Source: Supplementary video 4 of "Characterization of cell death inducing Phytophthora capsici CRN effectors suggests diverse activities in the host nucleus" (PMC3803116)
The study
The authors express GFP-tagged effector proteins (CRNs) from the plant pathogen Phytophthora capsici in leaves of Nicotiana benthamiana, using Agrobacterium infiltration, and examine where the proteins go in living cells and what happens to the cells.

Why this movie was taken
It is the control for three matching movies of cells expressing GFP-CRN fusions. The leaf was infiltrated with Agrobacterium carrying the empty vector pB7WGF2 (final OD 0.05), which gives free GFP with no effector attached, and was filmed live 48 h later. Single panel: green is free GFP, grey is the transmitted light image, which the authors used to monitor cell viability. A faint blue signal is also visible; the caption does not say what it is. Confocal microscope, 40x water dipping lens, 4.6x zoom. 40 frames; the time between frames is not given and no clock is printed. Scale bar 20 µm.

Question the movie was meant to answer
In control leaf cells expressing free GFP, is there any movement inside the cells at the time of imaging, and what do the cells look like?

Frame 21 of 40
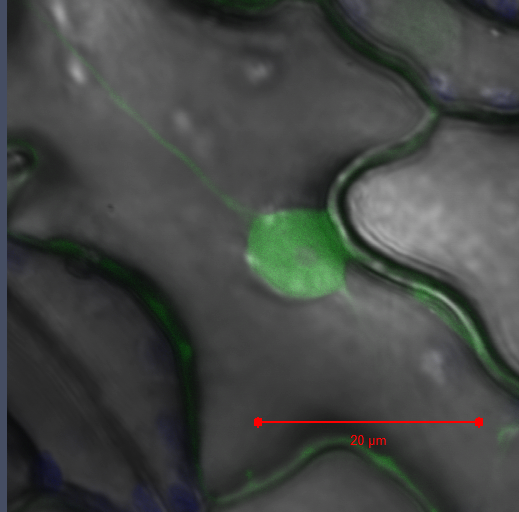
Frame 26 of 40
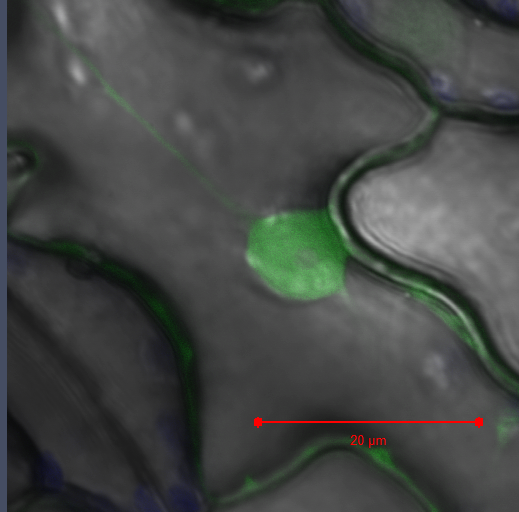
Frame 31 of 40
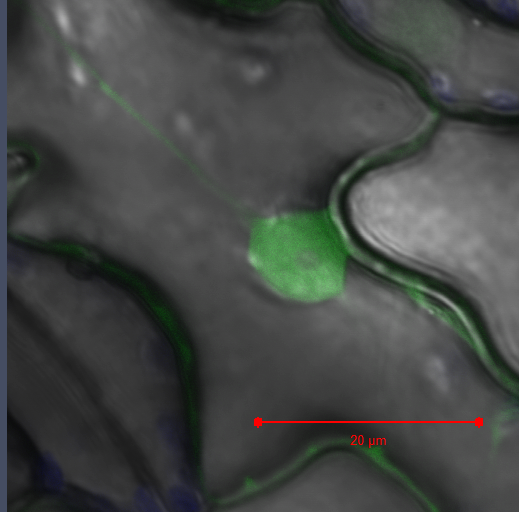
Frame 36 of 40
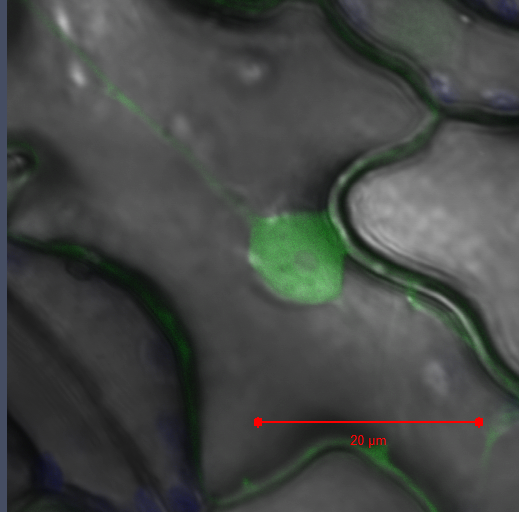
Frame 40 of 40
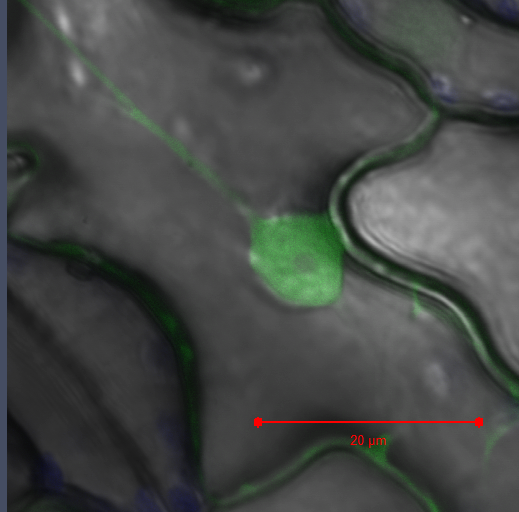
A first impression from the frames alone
A dark body runs almost 20 µm toward the nucleus, slowing on the way, and the strand fills with GFP in the same direction behind it. Seen: a dark body about 1 µm wide lies ever closer to the nucleus in frames 33-38. Its first steps are about 6, 5 and 4 µm, then it covers about 4 µm in two frames. From frame 37 the strand, faint near the nucleus for most of the movie, gains GFP, first in its outer part and then near the nucleus. Known: in plant cells myosin on actin moves organelles, and the surrounding cytosol is dragged along. Inference: one load may arrive with, or pull in, a pulse of cytosol, so strand thickness could depend on single transport events. The body's slowing could mean crowding, or a narrower strand near the nucleus.

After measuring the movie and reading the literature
Cytosol pulse and dark particle share a strand
In one living leaf cell, a dark speck about half a micrometre wide moves some 19 µm along a thin cytoplasmic strand toward the nucleus and one pulse of GFP follows it down the strand; with a single pulse, nobody can say whether the speck caused it.

The tests that would decide this cannot be run here: the movie has one strand, one pulse and two clear passages, in a single plane, with no stated frame interval and no inhibitor. The claims below are therefore about one cell.

What is seen. A dark body about 0.5-0.8 µm wide moves inward along the strand, at 12, 82, 141, 182, 196 and 229 px in frames 33-38, net 19.5 µm. Steps decline unevenly, and the spot ends about 7 µm short of the nucleus, slightly further back in frame 39. Frames 35-38 link automatically; the first link rests on a faint spot.

The strand then fills. Of 39 frame-to-frame steps, one whole-strand rise exceeds 3 robust SD, at frame 37 (7.3 SD). In the next step the outer half loses signal and the inner half gains it. That is an inward-moving pulse. The strand widens as well as brightening, while nuclear area, sharpness and other GFP-lined edges show no step. Whole-field refocusing is unlikely. A local tilt or bend, or a side strand that seems to join near the middle, is not excluded.

Does the body bring the pulse? The evidence points both ways. Against: through frame 36 the strand behind it is only 1.07-1.18 times its baseline, after 15 µm of travel. A smaller spot in frames 25-30 crossed the inner strand with no pulse, and sped up where the larger body slowed, which also speaks against crowding as a general cause. For: in frames 37-40 the gain just behind the body is larger than that ahead (for example 2.94 against 1.61 in frame 38), and the front lies near it. After the smaller spot the same stretch rose 1.16-1.46 fold, though from a low point and to less than before. I first read the pulse as overtaking the body; that does not hold, because the strand close to the nucleus had already brightened by frame 36. One of two passages came with a pulse, which cannot establish a link.

The first reader's claim that the strand was faint near the nucleus for most of the movie holds only for its second half.

The simplest account is streaming, with organelles and cytosol sharing a strand. The paper uses such movement as a viability check and its Figures 1, 5 and 6 are stills. The three other movies contain dark specks but no GFP-lined strand, so the pulse has no replicate. PMC4591342 already shows organelles and inert bodies streaming at similar speeds in this species. What remains new is one pulse, cause unknown.

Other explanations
1. The body drags the pulse or rides at its front (first reader). For: front near the body in frames 37-38, more gain behind than ahead in frames 37-40, same direction, weak rise after the small spot. Against: no clear gain behind it for 15 µm, so the pulse would have had to lag and then catch up; 1 pulse only. About 22%.
2. Strand tilts, bends or changes depth. For: its ridge shifts sideways about 5-8 px (0.5 µm) at the inner end; single plane, not excluded. Against: widening, outer fall with inner rise, no global focus step. About 10%.
3. A side strand joins. For: a faint fork near 80-130 px in frames 37-40. Against: the strand outside the fork brightens in the same frame. About 8% as sole cause.
4. Several bodies linked as one: plausible for 33-34 and 38-39; a loose search also gives a link 229->278 px and outward links. Affects path and speed, not the presence of moving bodies.
5. Noise, repeated frames, bleaching: rejected.

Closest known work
Nearest: PMC4591342 (opened by keyword), N. benthamiana: organelles, vesicles and inert 0.4-2.1 µm bodies stream at similar mean velocities (0.6-1.5 µm/s), slowed by myosin inhibition. Same: bodies and cytosol flow together. Left as new: one travelling GFP pulse in a single strand, n = 1.
PMC13680970 (opened by keyword): N. benthamiana leaf; tests whether faster organelles move others by flow or contact; mixed results, actin bundling favoured for mitochondria. Same question as drag; no strand GFP seen in the passages read.
PMC2504477 (opened): vigorous organelle streaming in nucleus-oriented strands with actin cables. No pulse in the passages read.
PMC4411111 (opened): transvacuolar strands as dynamic structures, free GFP at strand tips. No transport pulse in the passages read.
Houtman 2007 and Esseling-Ozdoba 2008 (hydrodynamic flow in plant cytoplasm) are cited there; not opened, not returned by search, and could already describe this.

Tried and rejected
Whole-field focus or drift: no step. First spot detector found nothing because its threshold was too high; re-run in a check. Automatic track search: strict threshold gives 2 inward tracks and 0 outward; at a looser threshold inward and outward links both appear, so loose counts are unusable. Whether the body excludes GFP: undecided. Pulse overtaking the body: withdrawn. Absolute speed: no frame interval. Filling in the CRN movies: no GFP-lined strand.

